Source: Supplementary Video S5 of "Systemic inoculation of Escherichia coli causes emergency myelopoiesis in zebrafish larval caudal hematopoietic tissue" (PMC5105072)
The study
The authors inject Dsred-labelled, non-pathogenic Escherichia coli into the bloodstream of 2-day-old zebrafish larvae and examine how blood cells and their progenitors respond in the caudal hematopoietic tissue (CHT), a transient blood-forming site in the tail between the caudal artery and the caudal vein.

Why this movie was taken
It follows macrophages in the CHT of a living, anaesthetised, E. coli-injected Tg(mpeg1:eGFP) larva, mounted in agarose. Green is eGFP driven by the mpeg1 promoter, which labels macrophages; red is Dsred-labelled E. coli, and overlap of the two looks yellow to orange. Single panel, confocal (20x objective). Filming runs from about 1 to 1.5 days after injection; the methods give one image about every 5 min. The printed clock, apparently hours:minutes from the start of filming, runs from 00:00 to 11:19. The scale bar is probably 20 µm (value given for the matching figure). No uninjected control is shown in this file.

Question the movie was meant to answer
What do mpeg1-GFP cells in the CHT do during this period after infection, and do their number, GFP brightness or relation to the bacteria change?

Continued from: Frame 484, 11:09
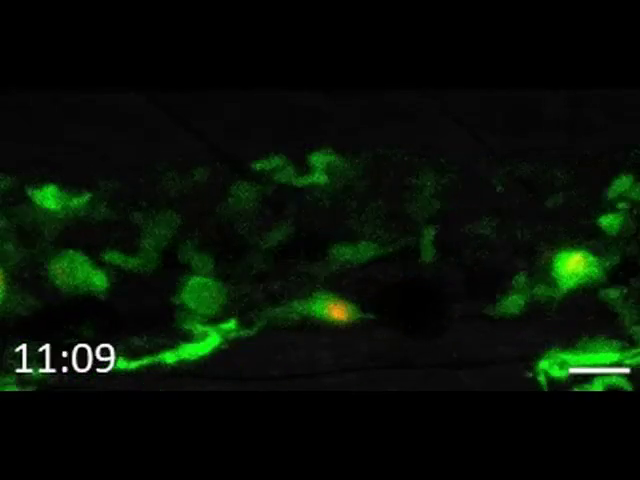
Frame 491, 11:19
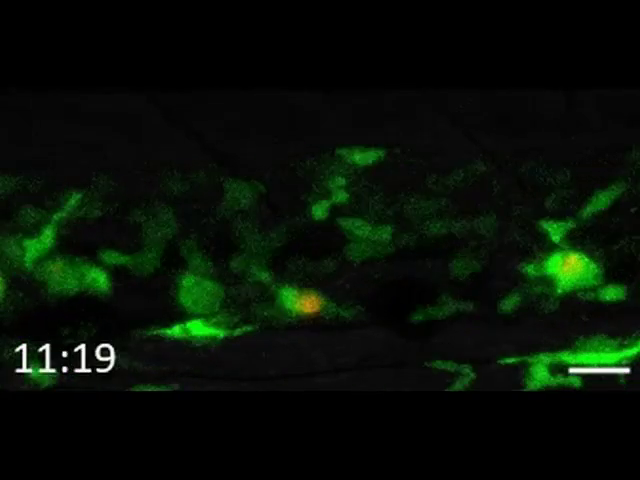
The bright ventral macrophage inspects the carrier and pulls back without its bacteria, repeating the pattern of earlier contacts. At 11:14 it gathers into a thick body and its arm reaches the carrier, whose lower edge brightens with mpeg1-GFP; by 11:19 the arm has withdrawn and a gap separates them. The carrier moves about 9 µm in the first 5 minutes, then only about 2 µm, and its front process now points dorsally. Contact may have slowed and redirected it, though carriers also pause unprompted.

The anchored macrophage sends out short protrusions but keeps its Dsred. A slender macrophage reaches across the dim, faintly loaded cell at left, with no transfer seen. The dorsal macrophage resolves into separate pieces, perhaps a stretched cell cut by the optical section; fragmentation is unproven. The rounded macrophage ends undivided.

Across the movie, loaded macrophages stay motile and mostly retain their cargo, with no proven division, death or clearance. The dorsal mpeg1-GFP signal fell, rose about fivefold in area by around 09:00, and ends close to its starting level, so no lasting gain in number or brightness is shown; traffic and shifts in depth could produce such a swing.

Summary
In the CHT, macrophages holding phagocytosed E. coli share the niche with roaming macrophages that show little or no Dsred. At 00:00 about six Dsred masses lie in or beside mpeg1-GFP cells, so most uptake probably preceded filming. Unloaded branched cells crawl along the ventral side at about 3 µm/min, extending, retracting and draping over a fixed, opaque pigment cell, probably a melanophore. They repeatedly touch or overlap loaded cells. The closest wrapping, at 02:39-02:54, ends by 03:14 with the Dsred left in a dim carrier, which then travels about 60 µm by 04:39 and, probably as the same cell, about 100 µm between 07:24 and 07:54.

Other loaded cells alternate pauses with runs, commonly 4-6 µm/min between scans and perhaps 7-9 µm/min where identity is less certain. One loaded macrophage at right stays largely anchored for hours, and a rounded, dimmer macrophage farther left also remains near its place. Two loaded cells formed a compact unit from about 01:29 to 02:49, then left view; fusion or engulfment was not resolved. At 11:19 two clear cargoes and one faint one remain. I saw no definite division, death, cargo transfer or bacterial release.

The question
The movie answers partly. Its clear result is behaviour: mpeg1-GFP cells patrol, probe neighbours and carry compact bacterial cargo while remaining motile (01:24, 05:44, 09:54, 11:19; the failed wrapping is at 02:34-03:14).

Number and brightness change without a lasting trend. Dim mpeg1-GFP cells in the dorsal CHT cover about 16% of that region in the first hour, 6% at 3-4 hours, 30% at 8-9 hours and 14% at the end. The anchored and rounded macrophages do not brighten with them, so a change in detector gain is unlikely, but arrival, local brightening and a shift in imaged depth cannot be separated. Distinct Dsred masses fall from about six to three at 05:44 and 09:54, then to two clear and one faint; departure, depth or digestion could each contribute. Without an uninjected control, no behaviour can be attributed to infection.

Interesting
1. Unloaded macrophages repeatedly contact carriers without taking their cargo. Living carriers may lack "eat-me" signals, so contact could be surveillance. Some contacts may be only overlap: branched arms stay bright across the pigment cell (03:29-03:49, 08:49-09:24), whereas loaded cells fade or vanish on reaching it (08:24, 10:54-10:59), so the two can lie at different depths. Moderately sure that no lasting transfer followed. Test with fast z-stacks, differently coloured macrophages, and induced carrier death.

2. Bright, slender roamers contrast with dimmer, rounder cells, some loaded and some anchored. In wounded larval fins, tnfa-positive macrophages are rounder and slower than tnfa-negative dendritic ones (PMC4521581), so activation state is one candidate; but loaded cells here also run fast. Dimness might reflect depth or lowered mpeg1 expression, which intracellular pathogens cause after days (PMC4596833), though these E. coli are non-pathogenic. Low confidence. Test by photoconverting single macrophages, adding a tnfa reporter and a second macrophage marker, and comparing uninjected larvae.

3. Branched and loaded cells reuse a ventral route past the same pigment cell. The venous wall or stromal gaps may guide them. Moderately sure of the shared route, unsure of its cause and of whether the depth is shared. Test with an endothelial reporter and flow tracer in unpigmented larvae, asking whether paths follow the vein wall and change when flow is reduced.

